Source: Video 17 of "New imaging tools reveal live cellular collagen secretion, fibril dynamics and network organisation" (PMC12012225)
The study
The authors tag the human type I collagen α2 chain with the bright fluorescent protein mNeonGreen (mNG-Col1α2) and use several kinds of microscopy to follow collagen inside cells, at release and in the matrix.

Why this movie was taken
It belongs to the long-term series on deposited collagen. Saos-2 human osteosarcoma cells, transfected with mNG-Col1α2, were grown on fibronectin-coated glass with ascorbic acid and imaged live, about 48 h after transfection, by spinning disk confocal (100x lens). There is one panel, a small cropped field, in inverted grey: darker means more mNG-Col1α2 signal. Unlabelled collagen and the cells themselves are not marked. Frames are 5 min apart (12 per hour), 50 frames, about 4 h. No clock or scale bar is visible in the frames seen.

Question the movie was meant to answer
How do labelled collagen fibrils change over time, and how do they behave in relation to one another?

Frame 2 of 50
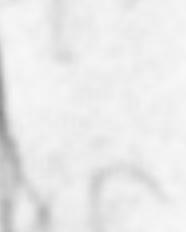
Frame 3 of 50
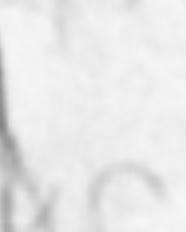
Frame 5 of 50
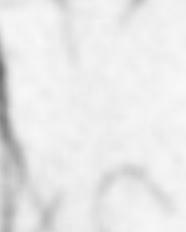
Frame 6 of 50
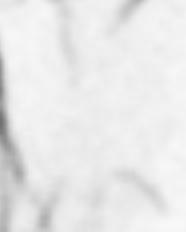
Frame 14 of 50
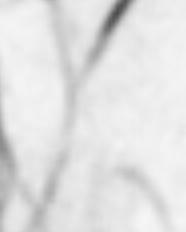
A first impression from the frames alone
Two fibril ends extend toward each other across apparently empty space, as if following a hidden track. Seen: the first strand and the bundle's branch lengthen from opposite sides. Before any continuous labelled path is clear (frames 8-10), their ends already lie roughly on one gently curved line. The gap is faintly bridged by frames 13-14, and the second strand arrives at nearly the same place and time. Known: type I collagen fibrils can lengthen at tapered tips, and cells and fibronectin can guide where they are placed. Inference: three ends meeting within a few frames may mean an invisible guide, such as an unlabelled or poorly labelled fibril, a fibronectin fibril, or the edge of an unmarked cell. If so, part of the apparent tip growth could be progressive labelling of an existing fibril. One continuous fibril tilting into focus is the main alternative.

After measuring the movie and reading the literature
Two collagen fibrils grow together; no track seen
In one filmed event, two glowing collagen strands grow from opposite sides, pause about 1.5 µm apart and then join, as the paper already shows, and no labelled track is measurable in the gap beforehand.

The test that the hidden-track idea needs, a fibronectin or total-collagen channel with z-stacks, cannot be run: the movie has one channel. What follows is one event.

Two labelled collagen fibrils do grow toward each other. Along the path they later share, the upper end advances at about 0.09 µm/min in frames 2-8, and the lower end waits, then moves at about 0.19 µm/min in frames 5-7. Both stall with about 1.5 µm between them for some 20 minutes (frames 8-12), and the gap is bridged between frames 12 and 13. All of this is ordinary for the paper: its Fig. 6 plots speeds of about 0.045-0.20 µm/min, and an isolated fibril that pauses for about 20 minutes and then jumps about 2 µm in 5 minutes.

The features that suggested a track are weaker than described. The two ends point 25-33° apart, and the upper end extended straight would miss the lower tip by 0.6-0.8 µm, although they do roughly face each other. The second strand lands on the side of the first, about 1 µm above its tip, though at the same time as the bridging. The averaged gap holds no labelled line before contact; a track brighter than about 12-15% of the first strand would have shown. A fainter one is not excluded, and one per-frame measure is borderline (2.20, null maximum 2.21). Tilt into focus is disfavoured: the arch shows no focus jump, and the strands are not clearly wider at their ends or in the new bridge.

Of five other movies opened, one, MOESM19, clearly has opposed fibrils that meet. It is a wide V closing end to side near an existing node. Facing ends across an empty gap were seen in none of the five.

The event is in the paper: Fig. 9A shows this field with three fibrils marked as growing toward each other before joining, and the text and Movie 17 legend describe it. The guide idea is partly there, as a 'pre-existing fibril or path' for Movie 14 and a 'faint unresolved fibril' for Fig. 8B, and fibronectin as a collagen template is published.

Best reading: ordinary tip growth, encounter and bundling (about 0.68). Less likely are an unlabelled guide (0.17), progressive labelling of an existing fibril (0.08), tilt (0.04) and artefact (0.03). What is left as new is only the measured angles and the limit on a labelled track.

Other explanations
(a) Unlabelled guide (fibronectin fibril, unlabelled collagen, cell edge) followed by both ends, with true growth; about 0.17. For: fibronectin-coated dish, native collagen present, relaxed fibronectin fibrils are published templates for collagen, smooth final stem; the authors write 'pre-existing fibril or path' for Movie 14 and 'faint unresolved fibril' for Fig. 8B. Against: no direct evidence here; alignment loose; third strand meets a shaft; the one comparable meeting (MOESM19) is a wide V.
(b) Progressive labelling of an existing unlabelled fibril; about 0.08. For: label arrives late and signal thickens along paths. Against: advance, stall and jump all match growth plotted in Fig. 6B-C. Cannot be separated without a total-collagen stain.
(c) One continuous fibril tilting into focus; about 0.04. For: one plane, gap fills within one frame. Against: ends lengthen stepwise, no arch focus jump, and no clear widening near the ends or in the new bridge, which defocus should give (frame 7-8 upper end is slightly wider, 15 against 12-14 px).
(d) Display or registration artefact; about 0.03. Shifts up to 8 px corrected; no saturation or duplicates.

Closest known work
PMC12012225 (opened): nearest; same movie and same event, plotted as Fig. 9A. Left over: only the measured end angles and the empty-gap limit, which are refinements. PMC4539566 (opened, passages): relaxed fibronectin fibrils act as templates for collagen I; same idea as the proposed guide, from Fn-FRET and immunostaining, not live opposed ends. PMC8801470 (opened, passages): nascent collagen I fibrils co-localise with fibronectin fibrils in fixed cells. PMC2577133 (opened, passages): review, fibronectin and integrins specify where collagen assembles. PMC6759523 (opened, passages): live GFP-collagen in bone cells; cites Lu et al. 2018 for dependence on fibronectin; no opposed-end meeting in the passages read. PMC2887488 (opened, passages): tapered tip growth in vitro, about 0.5 µm/h. Silverman et al. is known only through the source paper's Discussion; not found by search.

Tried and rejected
Faint labelled track: averages of registered frames 1-6, 8-12 and 1-12 against 88 shifted copies show no excess; the per-frame maximum for frames 8-12 is borderline (2.20, null max 2.21). Collinearity: end lines 25-33° apart. Focus tilt: no arch jump, no clear widening. Stall as something special: rejected, Fig. 6B plots similar pauses and jumps. An automatic tip for the second strand failed after frame 10, as its profile merges with the first strand; contact was read by eye. Thresholded tips after frame 12 are meaningless because the gap is bridged.

